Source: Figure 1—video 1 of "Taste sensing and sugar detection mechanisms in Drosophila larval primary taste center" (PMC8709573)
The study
The authors image calcium in the taste neurons of the terminal organ ganglion (TOG), the main external taste organ of the Drosophila larva, while tastants are washed over it, and test larval taste behaviour.

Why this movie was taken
It illustrates the whole-organ recording and cell segmentation method. A semi-intact third-instar head preparation sits in a microfluidic chip. All neurons express cytoplasmic GCaMP6m (green, brighter when calcium rises) and nuclear RFP (red) under nSyb-Gal4. RFP was acquired as one stack and copied to every time point, so red carries no timing information. Left: fluorescence. Right: one spot per segmented neuron, coloured by its GCaMP intensity, blue (low) to red (high). Spinning disk stacks of 25 slices, 1.5 µm each, 2 s per stack; drift-corrected. The usual protocol is 60 s wash, 30 s tastant, 30 s wash; the tastant and stimulus time in this movie are not stated, and no clock is printed. Scale bar 10 µm.

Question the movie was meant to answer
Can calcium signals be followed in individual neurons across the whole organ, and does the signal of each cell change over the recording?

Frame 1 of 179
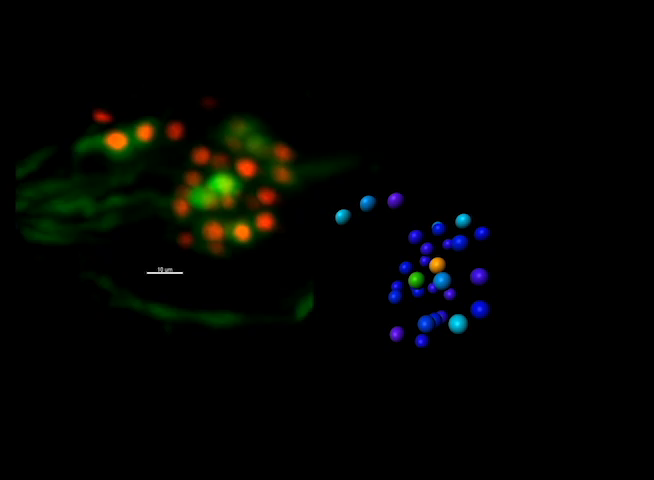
The terminal organ ganglion is the larva's main external taste organ, a compact cluster of roughly 30 sensory neurons (PMC4753250). Each neuron normally sends a dendrite to a sensillum at the head tip and an axon along the maxillary nerve to the subesophageal zone of the brain (PMC3902218). Tastants bind receptors or open channels on the dendrite, the cell depolarizes, and calcium enters through voltage-gated channels and sometimes the receptor channels, so somatic GCaMP6m reports excitation indirectly. Inhibition can appear as a fall if the cell has resting activity. Recording all cells together tests how a chemical is represented across the organ.

At the start, calcium signal is very uneven. Two adjacent neurons in the middle of the ganglion carry strong cytoplasmic GCaMP and rank highest in the segmented map, while a few others are intermediate and most are low, although their RFP-labelled nuclei show the cells are there. I will call the single tapering process on one side the dendrite bundle and the fibres opposite the axons, but this is a guess: several separate strands could equally be dendrites grouped by sensillum, and the single process the nerve.

This is presumably the wash baseline. The two bright cells may be spontaneously active or have higher resting calcium, but raw intensity also depends on sensor expression and depth, so only change over time can identify a response.

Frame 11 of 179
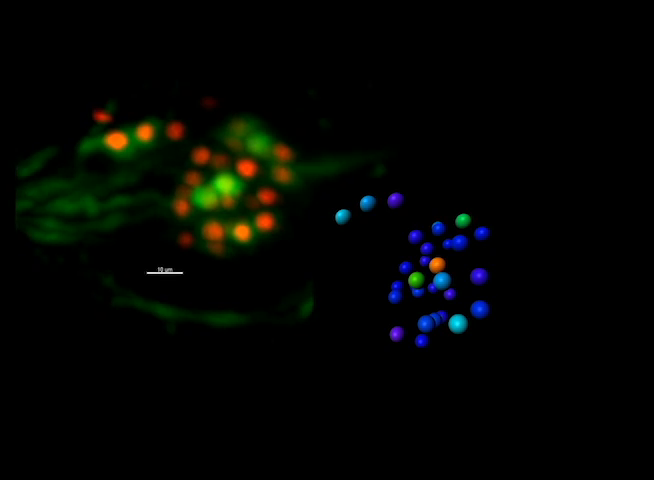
One neuron at the edge of the ganglion, near the presumed dendrite bundle, is raising its calcium while most of its neighbours hold steady. Its soma brightens progressively in GCaMP, and its spot climbs from the low-intermediate range toward the level of the second-ranked central cell. The brightest central neuron edges up only slightly, and the large low-signal population barely changes.

The rise builds over several frames and has not reversed, so it looks more like sustained calcium entry during repeated firing than a single brief transient. GCaMP6m and somatic calcium clearance also smooth fast spiking into a slow ramp. The usual protocol opens with a minute of wash, so spontaneous activity or a mechanical response to flow is more likely than taste, although the stimulus time is unknown. The tissue drifts by about 1 µm over these frames, which could contribute, but a shift that size would not readily brighten one soma so selectively.

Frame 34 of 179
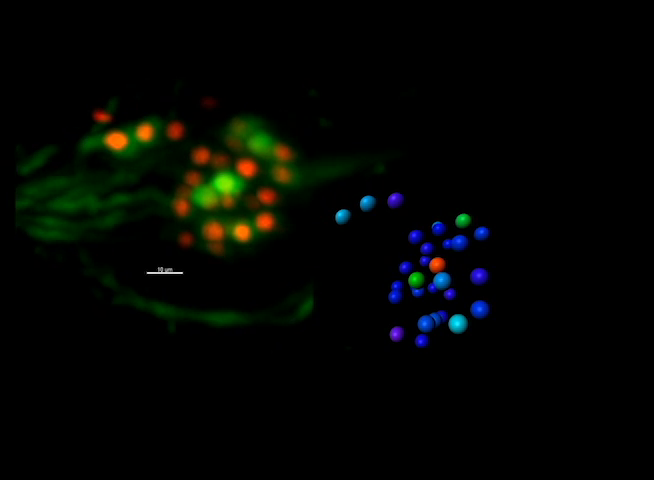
The ganglion stays close to a steady state, with no new neuron recruited and most cells still low in calcium. The edge neuron that rose earlier remains at its raised level in the GCaMP map. The frames advance in steps, each stack staying on view for about three frames, so if stacks are 2 s apart it has held for roughly 15 s. That fits a maintained higher firing rate or resting calcium better than a brief transient. The brightest central neuron ends slightly higher, but it wavers on the way, while its bright neighbour drifts slightly down, so neither is a convincing response.

The edge neuron's one drop, at frames 22 to 25, lasts a single stack, coincides with its soma and the central somata shifting by under 1 µm against the copied nuclei, and leaves the soma itself almost as bright, so it is probably sampling error. Motion can therefore change one cell's measured value selectively. The earlier rise is better supported, because the soma brightened as well as its spot. No organ-wide tastant response is evident yet.

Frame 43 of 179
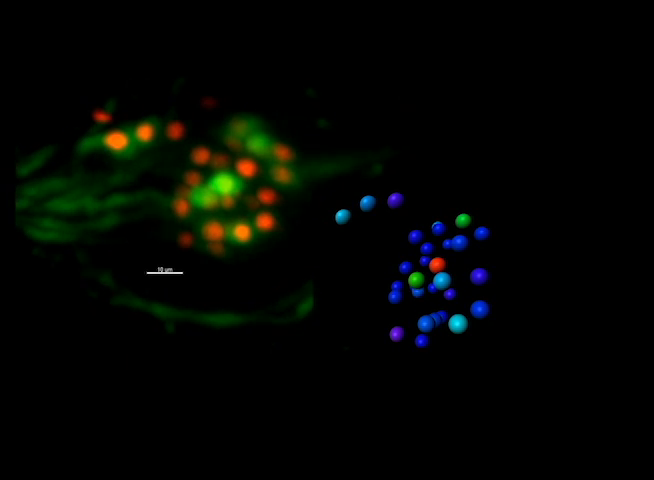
The ganglion's activity pattern is almost unchanged: no silent neuron switches on and no active one switches off. The brightest central neuron climbs slightly further in the segmented GCaMP map, mostly by frame 37, then levels off. That may be a small increase in its ongoing calcium entry, but the step is close to its earlier wavering, and its soma again shifts slightly against the copied nuclei by the end. Its bright neighbour and the edge neuron hold their levels, so the edge cell's raised calcium now looks persistent.

At about three frames per stack, the 179 frames would hold about 60 stacks, or two minutes if stacks are 2 s apart. That matches the usual protocol exactly, which would put the tastant at about frames 91 to 135. On that reckoning the ganglion has been in wash for under 30 s, so this is a baseline of ongoing activity rather than a lack of response. The quiet neurons cannot be called unresponsive, and inhibition of cells with such low signal would be hard to see.

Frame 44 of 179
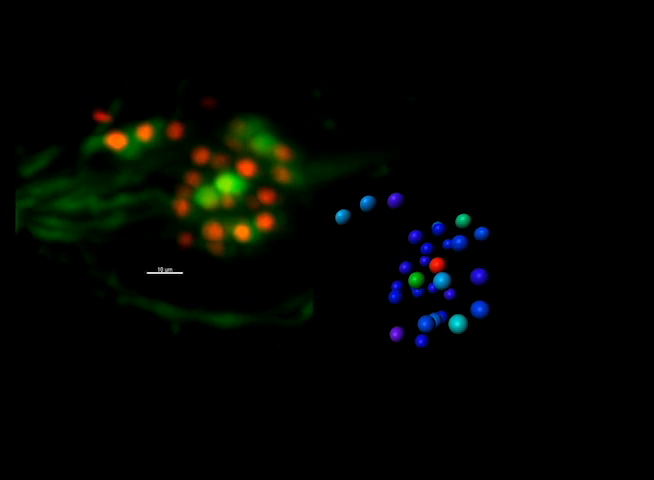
The whole tissue has moved in this single step, and the neurons' activity has probably not changed. The central somata, the edge neuron and the axon fibres all shift about 1 µm in the same direction against the copied nuclei. A contraction of residual head muscle or a pressure change in the chip could do this. By the usual protocol this is about 30 s into the wash, so a fluid switch is unlikely.

The edge neuron's measured GCaMP falls a step, and its soma, now off its sampling position, looks only modestly dimmer. A nearby spot on the side it moved toward reads slightly higher, and the bright central neighbour reads slightly lower, as expected if fixed spots now sample different cytoplasm. GCaMP6m could decay noticeably within one 2 s stack, so a real drop is possible but less likely. The brightest central neuron edges up no more than its earlier wavering, and no quiet neuron is recruited.

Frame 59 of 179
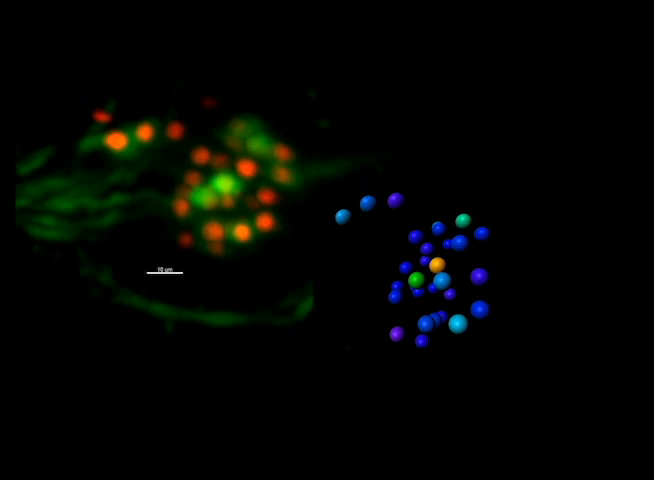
The brightest central neuron is the only cell with a clear change: its measured GCaMP holds until about frame 51, then steps down at frame 52 and again by frame 59, though it still ranks highest. These are two small drops spread over only four stacks, about 6 to 8 s if stacks are 2 s apart, so calcium could be settling as ongoing firing or channel entry weakens. Inhibition by a tastant is unlikely if the usual protocol was followed, because the wash would still be running.

Movement offers a competing explanation, because the somata slide back by about 0.5 µm at each of these steps. However, the spot reads lower at frame 57 than at frame 51 although the ganglion lies at almost the same position, so part of the fall may be real. Bleaching should also dim the bright neighbour, which holds steady.

The edge neuron keeps its reduced level without recovering, and a cell on the opposite side dips slightly. No quiet neuron is recruited.

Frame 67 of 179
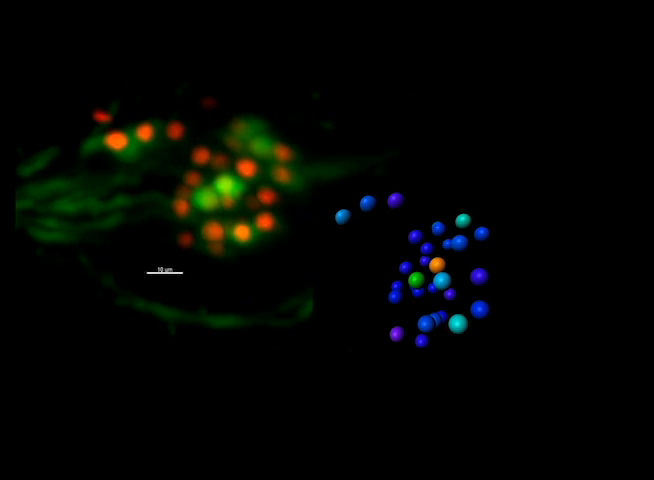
The ganglion is still near its resting pattern, with small calcium readings moving in opposite directions and no quiet neuron recruited. The brightest central neuron regains part of its earlier loss, mostly by frame 66. That weakens my earlier reading of a falling calcium level: inhibition or fading channel entry should not reverse just as the somata slide further against the copied nuclei, so much of that dip was probably positional.

The edge neuron drifts lower in the GCaMP map, and its displaced soma also looks dimmer, so its early rise may now be decaying as firing or calcium entry weakens. Movement in depth could do the same. A neuron on the opposite side of the ganglion climbs modestly over several frames, a possible slow increase in activity. The cell beside the central pair also reads higher, but the bright soma has moved toward it and probably contaminates its spot. None of this amounts to a coordinated tastant response.

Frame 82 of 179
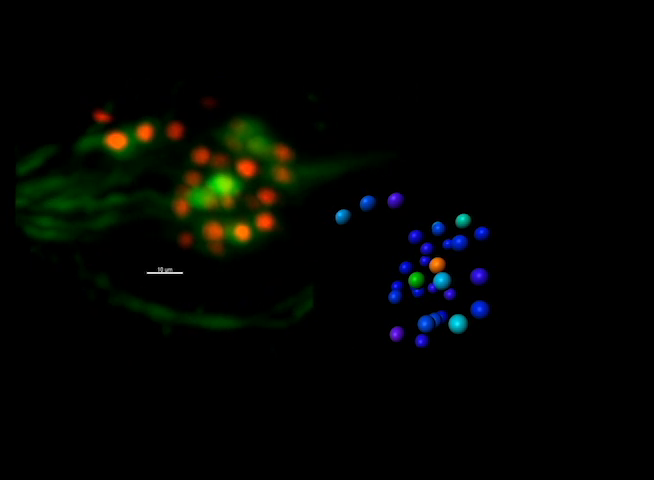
The ganglion remains near its resting pattern: no quiet neuron is recruited, and the two central neurons keep the highest GCaMP readings. The brightest one edges up slightly in the segmented map and its neighbour holds, which suggests steady calcium entry in both, although high sensor expression could also keep them bright.

The neuron on the opposite side of the ganglion slips back slightly by the end. This weakens my earlier suggestion of a slow increase in its activity. The edge neuron near the presumed dendrite bundle stops falling and may recover a little, so its decline was not a simple, continuing decay of calcium. Both changes are small, and the central somata and axon fibres move roughly 1 µm against the copied nuclei, so changed sampling is as likely as changed firing.

If stacks are 2 s apart, just under a minute has passed, so by the usual protocol the tastant has not yet arrived. Everything so far can serve as the baseline against which a taste response should be judged.

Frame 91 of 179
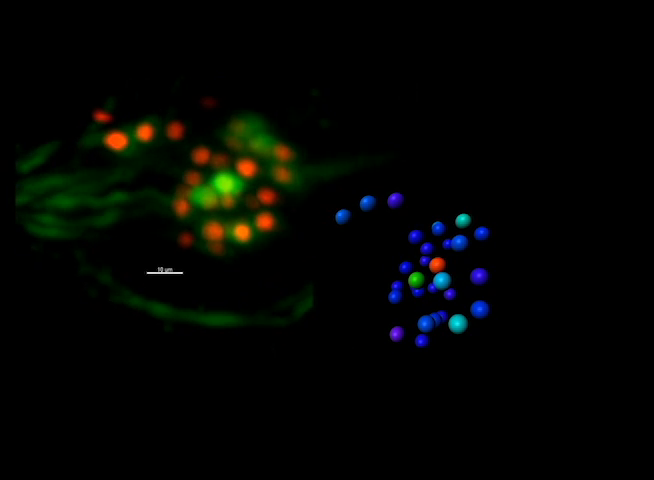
The brightest central neuron makes an upward step in calcium while the rest of the ganglion stays near its resting pattern. Its GCaMP reading is steady until frame 88, jumps to the top of the range at frame 89, and remains raised but slightly lower at frame 91. If stacks are 2 s apart, the rise fits a short burst of firing and calcium entry, with GCaMP6m beginning to decay. By the usual protocol the tastant would arrive at about frame 91, so the rise starts just too early to be a clear taste response.

Movement is again a rival explanation. Both central somata shift by about 0.6 µm at each step, and the bright soma may simply fill its spot better. Its neighbour keeps its measured level although its soma looks no brighter.

Two outlying neurons on the axon side read lower at frame 91, and their cytoplasm dims visibly without an in-plane shift of its own. Falling activity, a change in depth, or an effect of a new solution could do this; a single stack cannot tell. The edge neuron holds, and no quiet cell is recruited.

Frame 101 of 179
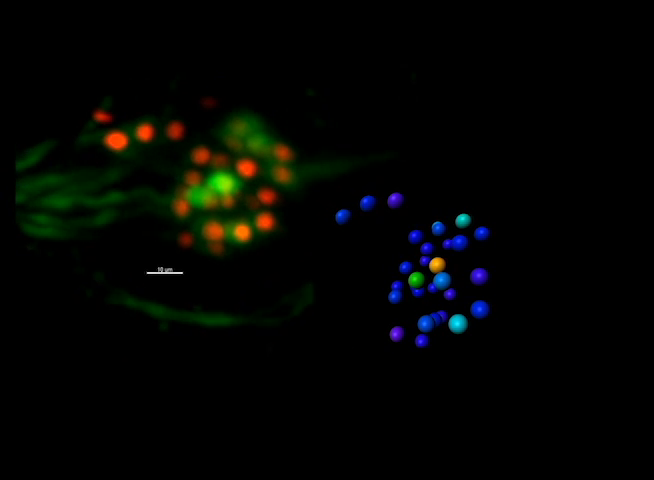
Two outlying neurons on the axon side keep losing GCaMP signal, which is the most consistent change here. Both readings step down with almost every stack from frame 91 to 101, and their cytoplasm dims together, by roughly a third since frame 88. The nearby curved fibre also begins to fade at its far end, so a slow change in depth or tilt is a strong explanation. By the usual protocol the tastant would have been entering since about frame 91, so inhibition of resting activity or an effect of the new solution on fluorescence is also possible.

The brightest central neuron loses most of its recent rise, and movement is the likelier cause. Its reading holds to frame 94, steps down at frame 95, then slips a little further and levels off, still the highest in the ganglion. Both central somata slide about 1 µm toward the axon side at that step, and the bright soma stays strongly lit. The low-ranked spot beside the pair falls at the same moment, as expected if it loses spillover from that soma.

The bright neighbour and edge neuron hold, and no quiet cell is recruited, so no excitatory taste response appears yet.

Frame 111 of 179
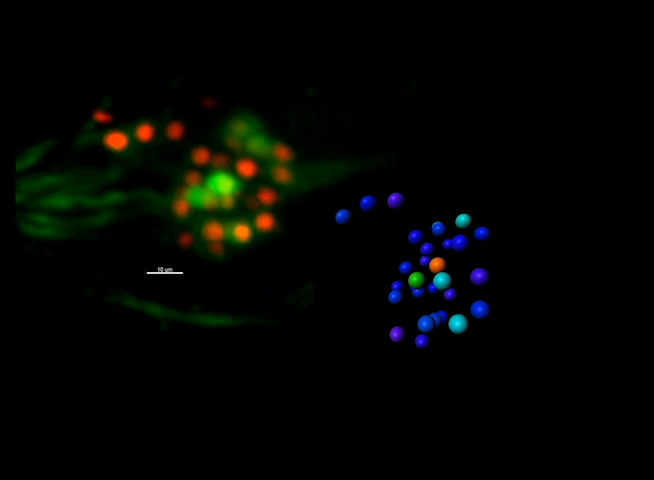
Two central cells begin to gain calcium signal together while most of the ganglion stays near its resting pattern. The brightest neuron's GCaMP reading holds through frame 105, edges up at frame 106 and rises again at frame 110. The low-ranked cell beside the pair rises at frame 106 and slightly more at frame 110, and the cytoplasm at its own position brightens too. No in-plane shift accompanies either step, so renewed firing and calcium entry are plausible in both. Spillover from the bright soma could still explain part of the smaller cell's gain.

A change in depth remains a rival. The curved fibre has been losing its far end gradually since about frame 95 and has nearly lost it now, and the presumed dendrite bundle broadens at frame 110, which suggests that the preparation is tilting slowly.

The two outlying neurons have settled at a low level, and the bright neighbour and edge neuron hold. By the usual protocol the tastant would now be present, so these small rises could be the start of a taste response, delayed while the chamber fluid exchanges, but spontaneous activity would look the same.

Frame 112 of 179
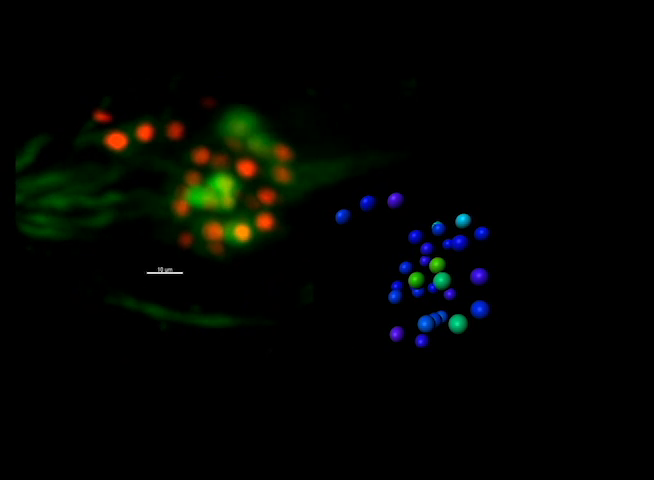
The ganglion shows its first coordinated change, with several neurons' calcium readings moving at once and in opposite directions. The brightest central neuron drops sharply in the GCaMP map to about its neighbour's level, while the cell beside the pair and the intermediate neuron on the opposite side both rise. A soma at the outer margin, beyond the edge neuron, becomes broader and brighter, and a partly hidden spot there rises with it.

This is the strongest candidate taste response so far: some neurons excited as another loses activity, within one stack and within the period when the tastant would be present by the usual protocol. Suppression of a larval taste neuron has been seen elsewhere, where denatonium inhibits the sucrose response of one terminal organ cell (PMC4753250).

Sideways movement explains it poorly, because the central somata and the opposite-side neuron shift by no more than about 0.5 µm in this step. A change in depth or tilt remains possible: the axon fibres and dendrite bundle alter slightly, and the curved fibre has been fading for several stacks, though it does not jump now. The stimulus is unmarked, so persistence will matter. The edge neuron eases slightly and most quiet cells hold.

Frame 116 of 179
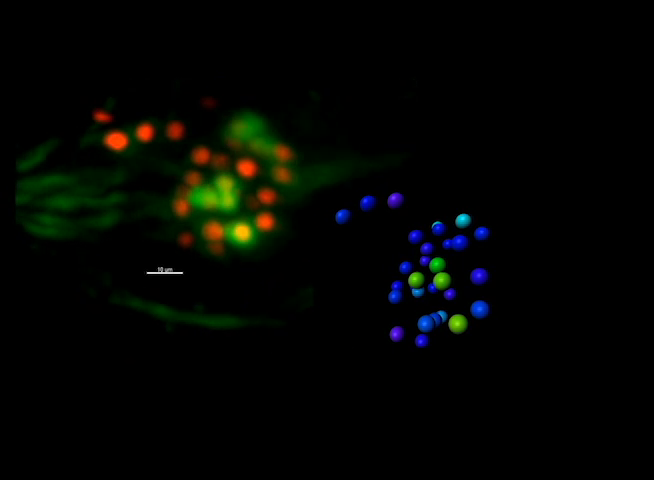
The coordinated change deepens, with two neurons gaining calcium strongly as the former leader keeps losing it. All readings hold through frame 115, because one stack is repeated, then move together at frame 116. The neuron on the opposite side jumps into the top group as its soma brightens and fills around its nucleus, and the cell beside the central pair jumps almost equally. A small spot near the opposite-side neuron also rises. This is what a tastant exciting a subset of cells through their voltage-gated channels would look like.

The previously brightest neuron falls further. Its position stays lit but dim, while a separate bright soma now appears over the nucleus of the cell beside it, about 4 µm away. The tissue shifts by only about 1 µm in this step, so spillover from one sliding soma is a weak explanation, though a tilt could still alter which cell is sampled. Loss of firing in one neuron as its neighbour is excited is simpler.

The bright neighbour and the raised margin soma hold, the edge neuron holds, and most quiet cells stay low, so the response, if it is one, is selective.

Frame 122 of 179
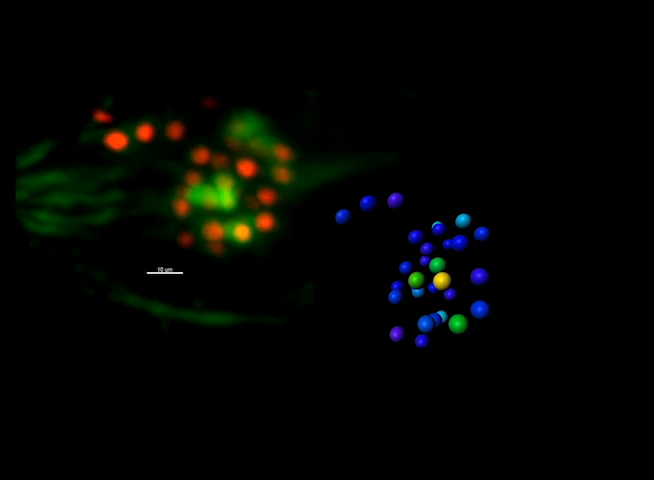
The active neurons now follow different time courses. The neuron on the opposite side of the ganglion loses part of its calcium signal at frame 119 and then holds well above its baseline, as expected if firing adapts after a strong onset. Its soma dims at the same position, so sampling accounts for little of the fall.

The cell beside the central pair instead keeps climbing. It holds at frame 119, then jumps at frame 121 to become the highest in the ganglion, with a visibly brighter soma over its own nucleus. Continued firing with calcium accumulating over several stacks would give this slow build. The original brightest neuron reaches its lowest level yet at frame 119 and recovers only slightly at frame 121, so it remains suppressed or inactive.

The changes have lasted about 8 s if stacks are 2 s apart, too long for a one-stack artefact. They fall where the tastant would be present by the usual protocol, so a taste response with sustained, adapting and suppressed cells is now the leading reading. Because one cell gains roughly as the other loses, a tilt that hands signal between adjacent spots is not excluded. The edge neuron eases slightly and most quiet cells stay low.

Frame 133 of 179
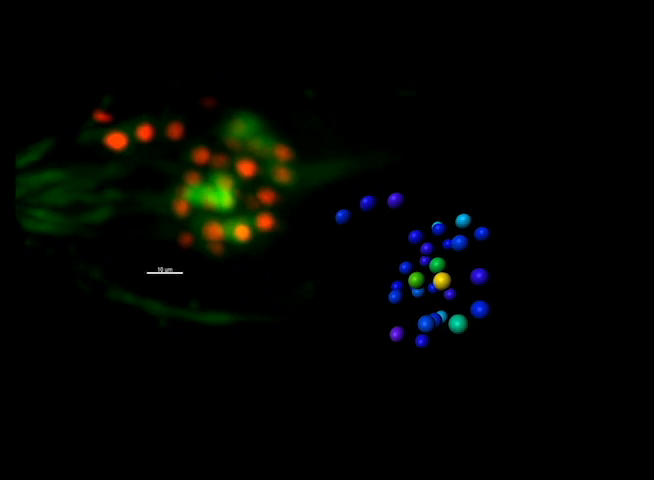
The cell beside the central pair holds its raised calcium as the most active neuron in the ganglion. Its GCaMP reading edges up to a peak at frame 127 and is back to its frame-122 level by frame 131, with its soma still bright. Maintained firing balanced by calcium clearance would produce this plateau. The original brightest central neuron stays low, slightly above its minimum, and its bright neighbour holds.

The neuron on the opposite side keeps losing calcium signal, with falls at frames 127 and 131, until it is only slightly above its baseline. Its soma dims at essentially the same position, so fading activity fits better than sliding. Taken with its abrupt start, this is a phasic course: strong onset, then decay over about 10 s if stacks are 2 s apart. The small spot near it stays raised.

One neuron sustains, one adapts and one is suppressed, which is how a taste organ could carry both the arrival and the continued presence of a chemical. By the usual protocol the tastant would still be present, but the stimulus is unmarked. The edge neuron holds and most quiet cells stay low.

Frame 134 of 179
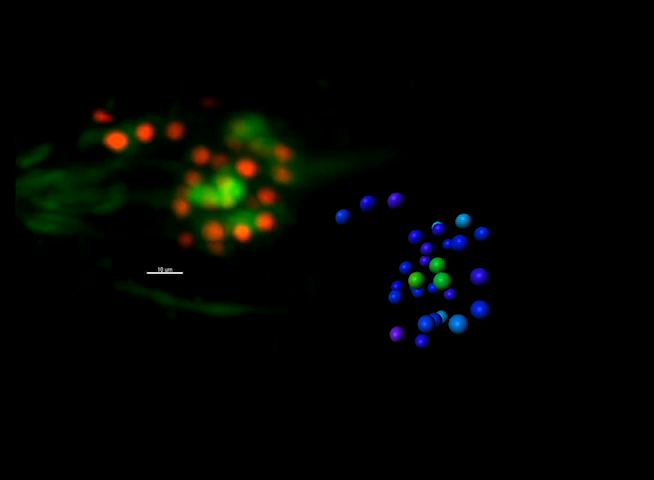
The tissue makes one of its larger jumps here, and the neurons' firing has probably changed little. The central somata and the neuron on the opposite side move about 2 µm against the copied nuclei, and the distant curved fibre about 3 µm, all in a similar direction. A twitch of residual head muscle or a pressure change in the chip could pull on everything together. By the usual protocol this is the last stack before the wash returns, so a fluid switch could be the cause.

The cell beside the central pair drops in the GCaMP map to about the level of its two neighbours, yet its displaced soma stays brightly lit, so this does not look like calcium being cleared. The opposite-side neuron's reading also falls, but its cytoplasm has left the copied nucleus and remains visible beside it. The jump shows what true displacement looks like: two distant somata move together and lose signal together. The opposed changes at frame 112 came without such a movement.

The original brightest neuron gains slightly, the bright neighbour and edge neuron hold, and no quiet neuron is recruited.

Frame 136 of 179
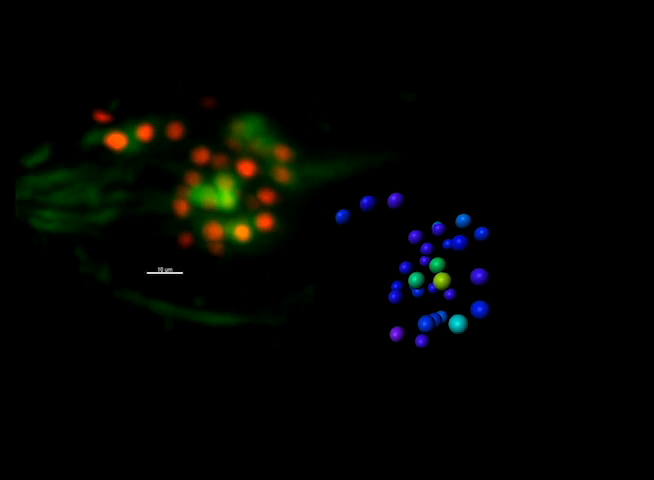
The tissue settles partly back after its jump, and some of the lost calcium signal returns with it. All readings hold at frame 135 and change together at frame 136. The cell beside the central pair climbs back to the top rank and the neuron on the opposite side regains some signal as their somata slide back over their nuclei. Poor sampling, rather than inhibition, therefore explains most of the losses at frame 134. Neither recovers fully to its level at frame 133, so some real decline may have begun.

The bright neighbour, long the steadiest cell, now drops clearly and its soma looks somewhat dimmer. The margin soma and the small spot near the opposite-side neuron also fall, the edge neuron dips, and the original brightest neuron remains low. By the usual protocol the wash would return at this stack, so several excited cells may be losing their drive. A change in depth is a strong rival, because the curved fibre shifts and shows more of its length and the outlying neurons' cytoplasm brightens again although their spots do not recover.

No quiet neuron is recruited.

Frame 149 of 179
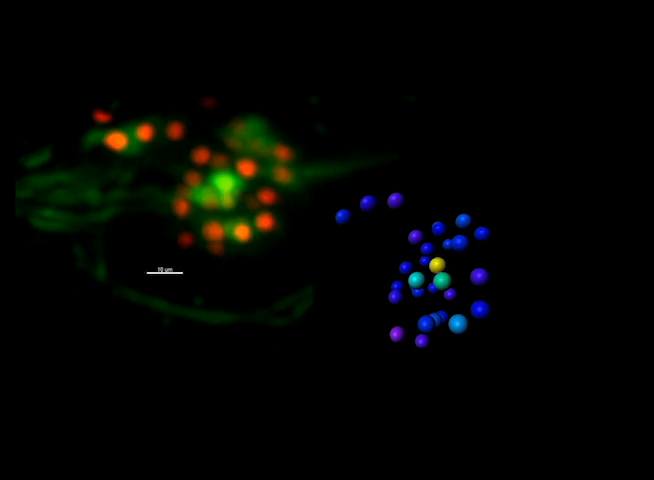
The coordinated change reverses: the original brightest neuron regains its calcium abruptly while the cell beside the pair falls back. The cell beside the pair loses signal at frame 140, holds near an intermediate level, and drops again at frame 149. In that same step the original brightest neuron, low since frame 112, jumps above every other cell, and its soma becomes round and intensely bright at its original place. The neuron on the opposite side and the small spot near it have also drifted back to baseline or below.

Excited cells decaying as a suppressed cell resumes firing is what removal of a tastant would produce. The altered state lasted from frame 112 to 148, about 24 s if stacks are 2 s apart, close to the usual 30 s application, with delays while the chamber exchanges fluid. That makes a selective taste response the best reading, though no stimulus is marked.

The ganglion shifts by less than 1 µm at frame 149, too little for one soma to travel the 4 µm between the two spots. Tilt is possible, but the curved fibre's far end returned at frame 140, well before this switch. The bright neighbour fell again by frame 140 and stays low, so it does not share the reversal.

